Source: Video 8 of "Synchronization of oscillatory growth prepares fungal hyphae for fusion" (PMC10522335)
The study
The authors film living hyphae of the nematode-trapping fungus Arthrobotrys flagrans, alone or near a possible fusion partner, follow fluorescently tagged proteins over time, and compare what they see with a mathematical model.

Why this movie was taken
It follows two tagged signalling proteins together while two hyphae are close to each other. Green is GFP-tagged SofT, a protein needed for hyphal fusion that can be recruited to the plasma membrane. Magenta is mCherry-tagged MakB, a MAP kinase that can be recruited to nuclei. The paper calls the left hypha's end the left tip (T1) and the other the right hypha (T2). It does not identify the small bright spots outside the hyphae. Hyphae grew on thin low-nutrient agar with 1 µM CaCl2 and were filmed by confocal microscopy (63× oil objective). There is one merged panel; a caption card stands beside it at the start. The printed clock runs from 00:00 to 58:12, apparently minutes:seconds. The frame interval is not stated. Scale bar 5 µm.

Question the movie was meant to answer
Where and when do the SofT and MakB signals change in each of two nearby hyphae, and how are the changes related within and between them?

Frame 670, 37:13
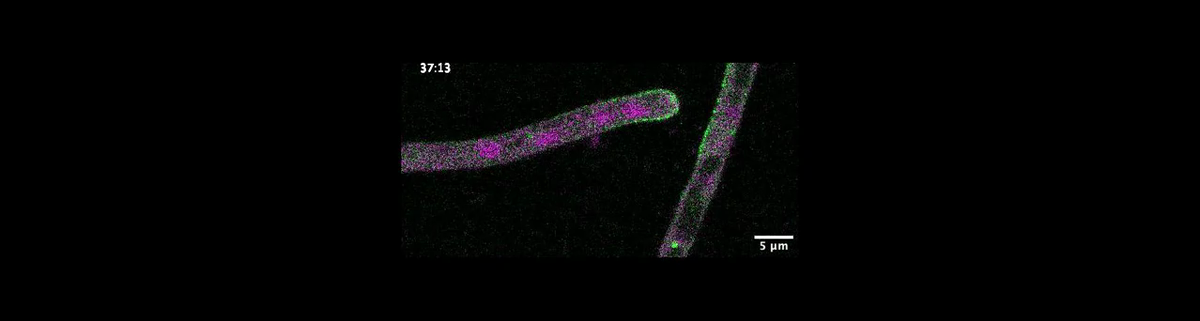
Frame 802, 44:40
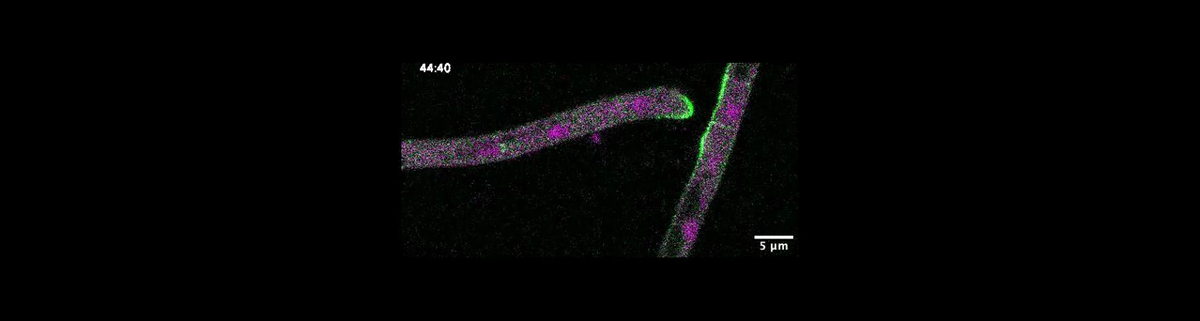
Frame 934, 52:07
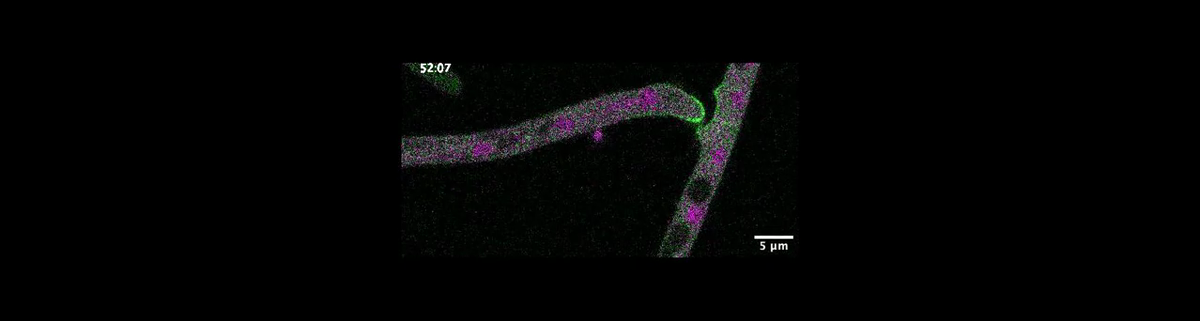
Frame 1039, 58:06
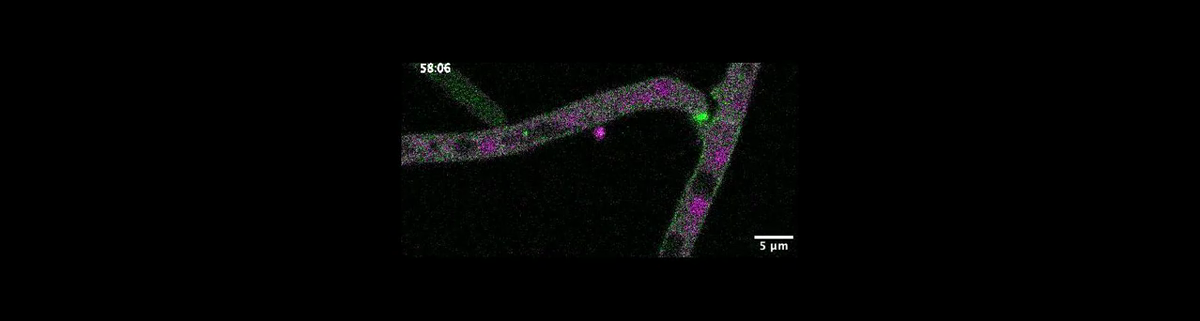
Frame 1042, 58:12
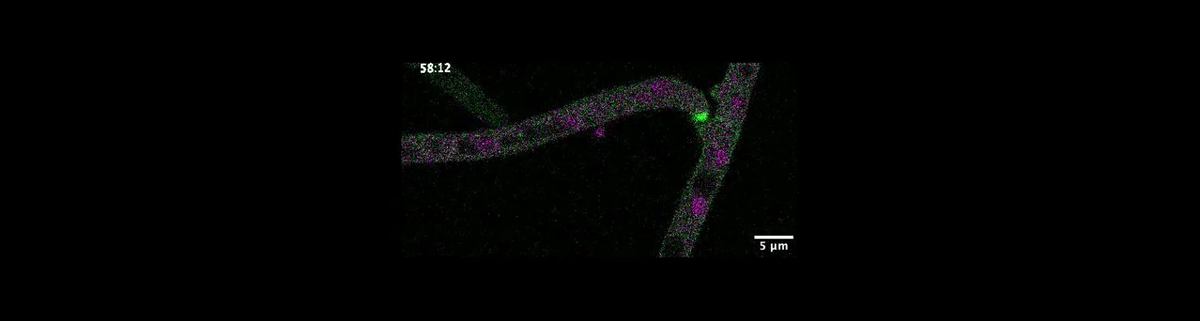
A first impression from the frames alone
Two SofT-lined outgrowths form on either side of the septum, and one is abandoned after contact. SofT bands on both sides pulse in the same T2 turn. The lower becomes a peg, the upper a smaller bulge (clear at 51:33 and 53:14). After contact at the peg, SofT on the upper bulge fades and the bulge stops developing by 56:38-58:06, while its outline remains. Inference: neighbouring compartments can both answer one partner and a winner is then selected, perhaps because junctional SofT depletes the shared pool or T1's signal becomes confined to the contact. Synchrony across the line suggests an open septal pore, or that both are driven by T1.

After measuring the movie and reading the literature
One hypha bulges twice across its cross-wall
In one filmed fusion event, as a fungal thread's tip approached a cross-wall-like line in its neighbour, the neighbour pushed out two bulges, one on each side of the line, pulsing the same fusion protein in step; after the tip touched one, the protein faded from the other over about four minutes and that bulge stopped growing.

A hyphal tip (T1) grew towards the side of another hypha (T2) and met a small peg. The reader claimed that T2 made two SofT-lined outgrowths, one each side of a septum-like line, and abandoned one after contact. In this single event the pixels support that description. What causes it is untested: ablation, photoactivation or more events would be needed, and this movie cannot supply them.

The line persists in averaged images and looks like a septum, though no marker shows it. From about 44 min SofT on T2's facing flank formed two strong bands with a weaker stretch between them, while flank farther down stayed near background. Both became outgrowths: the lower peg about 1.55 µm, the upper bulge 1.63 µm. They pulsed together in 5 of 5 cycles before contact, correlation near 0.8 within one frame and negative half a cycle away.

Why two? Until 48 min the point of T2 closest to T1's tip was at the septum; the peg became closest as it grew. A response zone straddling the septum and split by it would fit. That is inference.

Contact came at about 51-52 min. The upper band was not fading before it: peaks 135, 138, 127, then 114, 71, 23. The bulge grew a little more and stopped near 55 min. Stable T2 width and rising cytosolic GFP argue against defocus or bleaching, though septum contrast dips slightly late.

The selection reading is weakened. The lower band fell too, a cycle earlier (91, 19, 5), and the septum rows with it, while the junction stayed bright. This looks more like general loss of SofT outside the contact than defeat of one rival. Three cautions: the lower measuring region lies beside the junction and may have lost peg membrane; the lower band had begun to weaken before contact; and T1's own flank was declining before contact, so it is not evidence for a contact effect. Depletion of a shared pool is unlikely: cytosolic GFP rose and the junction did not gain. Synchrony cannot separate an open pore from driving by T1.

Fig. 3f shows this event only in stills before the bulges are obvious, with one SofT trace for T2. I found no mention of a second site. 0 of 5 other movies show it, but none has a visible septum there. The nearest opened paper, PMC13075794, reports accumulation at contact and in-phase tips in one fused unit. What remains new is the double pre-contact outgrowth, seen once.

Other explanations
1. Active winner selection: contact at the peg suppresses the second site (20%). For: the upper band was not fading before contact (135, 138, 127). Against: the lower band falls too, and first, with the measuring-region caveat. Decisive test (ablation) not run.
2. Depletion of a shared SofT pool by the junction (5%). Against: upper-compartment cytosolic GFP rises (53 to 70) and junction signal does not rise after contact (200, 186, 178). Junction brightness may be limited by display saturation.
3. Focus loss, bleaching or drift (5%). Against: width, edge and cytosol checks. For: slightly lower septum contrast late.
4. An ordinary branch starting near a septum (5%). Against: it pulses with the peg and faces T1.
Synchrony: open pore versus both sides driven by T1 is untested and cannot be separated; MakB nuclear signals either side also covary (r = 0.73 at 44-52 min), which fits both.
Why the bands are split at the septum (poor recruitment there, or separate polarity per compartment) is undecided.

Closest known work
Nearest opened: PMC13075794 (passages), N. crassa EOP-1 and SO. Same: both accumulate at the contact site; EOP-1 keeps oscillating there; several new tips of one fused unit recruit EOP-1 simultaneously; mutants fail to arrest growth after contact; EOP-1 also sits at septa. Differs: those tips arise after germling fusion and the marker is EOP-1. Left as new: two pre-contact, SofT-pulsing outgrowths on either side of a septum-like line facing one partner, one ending unused, seen once.
PMC10522335 (source, opened): anti-phase dialogue, one measured site per hypha.
PMC6455062 (review passages opened): fusion follows contact; erg-2 mutants fail to arrest growth after contact; no two-site case in the passages seen.
PMC4238974 (search opening only): out-of-phase SOFT and MAK-2 in germlings.
PMC3265482 (search opening only): polarisome proteins; not checked for double pegs.

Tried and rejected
Mean-in-band SofT minus cytosol underestimated membrane signal and went negative; replaced by left-edge maximum minus right-edge maximum. Edge displacement above about row 25 is unreliable. T1-tip and junction regions overlap after contact, so T1-versus-T2 phase there is not claimed. T1 alternation with the upper band is weak at zero lag (r = -0.18 at 44-50 min), though best lag is about half a cycle (0.49 at -54 s). SofT and MakB within T2 showed almost no zero-lag correlation (0.07 and -0.01 at 44-52 min). Circular-shift null: zero lag ranks 3rd of 91 because the signal is periodic; not used as a p-value. Upper-lower correlation drops to 0.08 after contact. Half-fall times failed in 3 of 7 cycles. Pool depletion and defocus were tested and judged unlikely.

